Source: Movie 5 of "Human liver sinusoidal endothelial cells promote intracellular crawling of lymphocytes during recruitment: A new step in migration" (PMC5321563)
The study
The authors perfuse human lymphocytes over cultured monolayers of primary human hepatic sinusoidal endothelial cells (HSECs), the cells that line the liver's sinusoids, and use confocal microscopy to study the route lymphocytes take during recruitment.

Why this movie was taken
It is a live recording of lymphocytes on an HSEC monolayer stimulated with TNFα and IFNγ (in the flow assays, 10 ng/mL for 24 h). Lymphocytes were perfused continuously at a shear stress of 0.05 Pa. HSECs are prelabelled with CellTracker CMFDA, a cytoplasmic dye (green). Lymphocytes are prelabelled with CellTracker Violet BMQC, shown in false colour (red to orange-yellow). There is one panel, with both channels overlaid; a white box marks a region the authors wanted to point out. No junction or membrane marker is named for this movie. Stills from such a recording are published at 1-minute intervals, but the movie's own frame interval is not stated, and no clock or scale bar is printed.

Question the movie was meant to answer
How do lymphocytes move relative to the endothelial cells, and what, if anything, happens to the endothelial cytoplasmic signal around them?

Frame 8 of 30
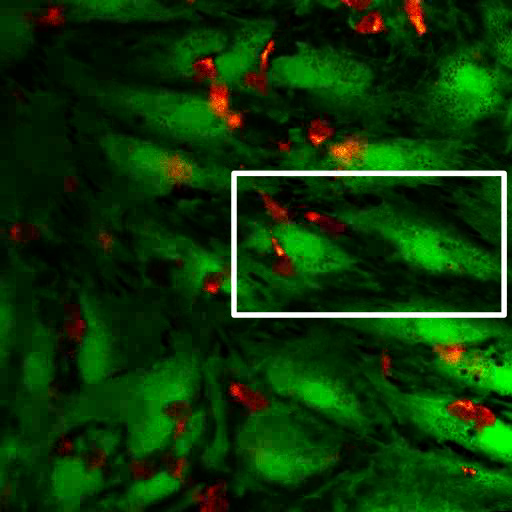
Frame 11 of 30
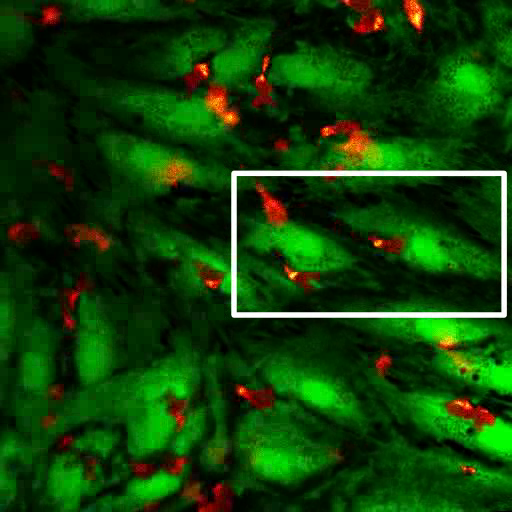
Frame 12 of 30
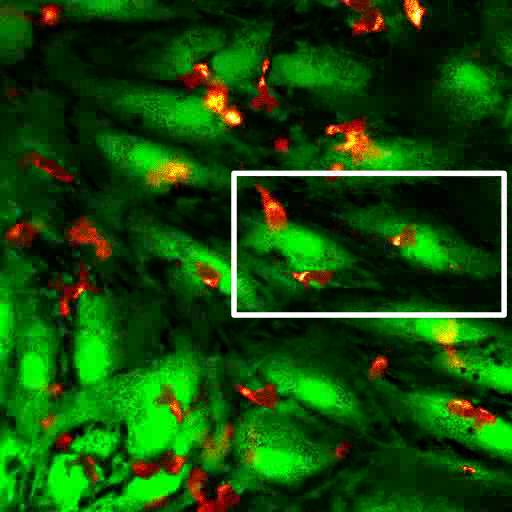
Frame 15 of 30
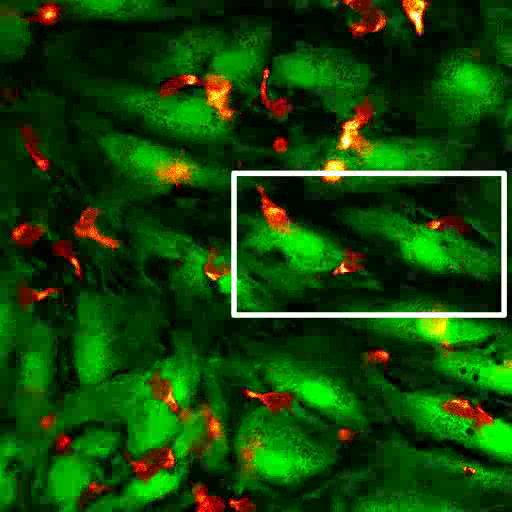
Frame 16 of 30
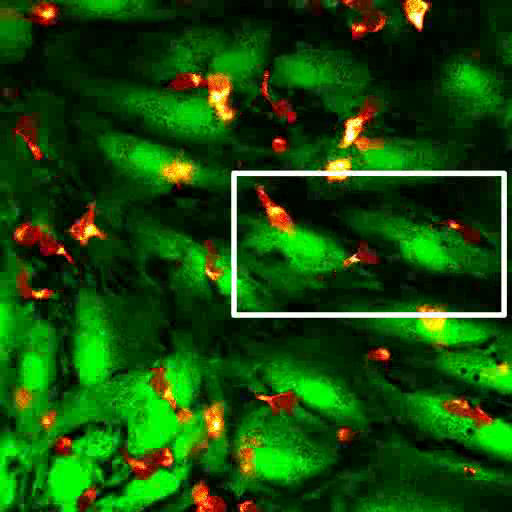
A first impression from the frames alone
A slow, unboxed passage splits the bright body of the large lower-left endothelial cell, which then rejoins. Seen: CMFDA in the upper part and main body of this cell is broadly continuous in frames 1-6. A lymphocyte front bites into the right side (about 7-11), advances into bright dye (12-14), and by 15-20 lies across the cell with dye on both sides, leaving a main body and a separate right-hand lobe. It draws out at the upper margin (21-23), and lobe and body look continuous again by about 24-27. This revises note 10: the 'upright endothelial cell' whose tip the lymphocyte rounds appears to be this lobe. Inference: this is another candidate intracellular or subcellular passage, through bright cytoplasm. It takes roughly 15 frames, against 2-4 at the boxed bridge and neck, so cytoplasmic thickness or nearness to a nucleus may set the speed. Alternative: two overlapping endothelial cells or two nuclear regions meet here and the lymphocyte follows their boundary; one plane without a junction marker cannot exclude this.

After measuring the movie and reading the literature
Lymphocyte parts a liver cell's core, which re-forms
Over about 15 frames (roughly as many minutes) a lymphocyte opens a dark slit through the brightest part of one cultured liver endothelial cell, and the slit largely closes behind it so that the bright part regains its former place and outline; four other cells in the same recording also close after a lymphocyte-filled gap.

What cannot be settled comes first. These files hold no nuclear, membrane or junction marker and no z-stack, so whether the lymphocyte is inside the endothelial cell or beneath it, and whether the bright lobe is a nucleus, are untested. The idea that thickness sets the speed was tested and came out against.

The visible event is real. Movie 4 is the same sequence without the lymphocyte channel, so the hole is not an overlay effect. A lymphocyte reaches a corner of the large lower-left cell's bright body at frames 6-7, advances through frame 14, and from 15 to 21 lies in a slit reaching the upper margin. Green in the slit falls to 0.2-0.5 of the flanks. Across the upper lobe the ratio is 0.93-0.99 for ten frames before and 0.94-0.97 from frame 26. The lobe returns to the same centroid within a pixel, with similar area and angle.

Two findings weaken the first reading. A waist divided the body before contact, and the lymphocyte enters exactly there, so boundary-following may explain the entry. It explains the upper slit less well, because no dip existed along it. And closure is incomplete at both ends at frame 30.

The event is not alone in its recording. A screen that did not include the target found 4 of 12 bright bodies slit below 0.6, all with lymphocyte signal in the gap, and all closed again; with the target that is 5 of 5. In the TNF-only field no lymphocyte-linked slit was found: 0 of 21, or at a looser threshold 1 of 11, a static dip without lymphocyte signal. This is one field per condition; a pixel-level comparison points the same way, but shrinks at a stricter threshold (0.17 against 0.10).

My inference, at about 75%, is that the lymphocyte moves within the cell's depth, in a channel or a tight groove, and pushes perinuclear material aside that then recovers. A nucleus cannot be cut and healed, so if the lobe is one, it must have bent or left the plane; the left half of the lobe stayed or became bright while the slit was open, which argues against a simple sideways shift.

This passage is slower than two boxed tracks, yet speed across the field rose slightly with dye brightness, and gaps through bright bodies lasted 1 to 14 frames.

The paper reports cytoplasmic redistribution in general and its Movies 3 and 4 contain this event unmarked. Deformation of endothelial nuclei by T cells beneath them is known (PMC4800500). What is left is a measured example of opening and in-place closing: a new case of a known kind.

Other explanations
1. The lymphocyte follows a boundary between two overlapping cells or two nuclear domains (about 20% for the whole path; likely at the entry). For: waist before contact, of a size seen between neighbouring nuclei in Movie 2 (0-0.34); persistent entry notch. Against: the upper slit crosses a lobe at 0.93-0.99 for ten frames before and 0.94-0.97 after. A flat overlap that gives no dip stays possible.
2. Lymphocyte above an undisturbed cell (under 5%). Against: the green-only channel shows the hole. Over bright dye, lymphocyte pixels with green below half: 0.23 with IFN-gamma, 0.07 TNF-only, lymphocyte-free pixels 0.02 and 0.01; the contrast shrinks to 0.17 vs 0.10 at a stricter lymphocyte threshold, and median green at lymphocytes is similar (0.86 vs 0.92; 0.87 vs 0.89).
3. Focus, gain, compression or overlay artefact (under 3%). The slit is local, moves with the lymphocyte, and is present in unsaturated frames 7-11.
4. Permanent splitting of the cell (under 2%): the lobe re-forms in place.

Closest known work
PMC5321563 (source, opened): same recording, same phenomenon in general (lymphocytes displacing endothelial cytoplasm while crawling inside); differs in not describing this cell, the in-place recovery or timing.
PMC4800500 (opened), nearest independent: T cells crawling beneath endothelium mostly skirt nuclei with minimal deformation; with lamin A/C reduced they push and deform nuclei, stay longer and go slower. Same: a crawling T cell against the thick nuclear region. Differs: nuclei stained, subendothelial, other endothelium, no intracellular route.
PMC8121105 (opened): junctional and transcellular T-cell crossing by serial EM; nothing on perinuclear parting in the passages read.
PMC9376816 (not opened, abstract): a migrating cell's own nucleus deforms around thin obstacles. PMC8437435 (not opened, abstract): neutrophils pass beneath junctional flaps.
Left as new: only the quantified opening and in-place closing of bright perinuclear bodies, 5 in one recording.

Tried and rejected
Thickness-sets-speed: speed against underlying dye gave a weak opposite trend with rough, sometimes merged tracks, and gap durations of 1-14 frames. Dimming of the lobe's left half as a sign of nuclear displacement: 0.61 of the body at frame 15 while the lymphocyte covers it, back to 0.95 at 21; does not show displacement, since the left half recovers while the slit is still open. Segmentation in saturated frames unreliable. Searches found no report of the same event.

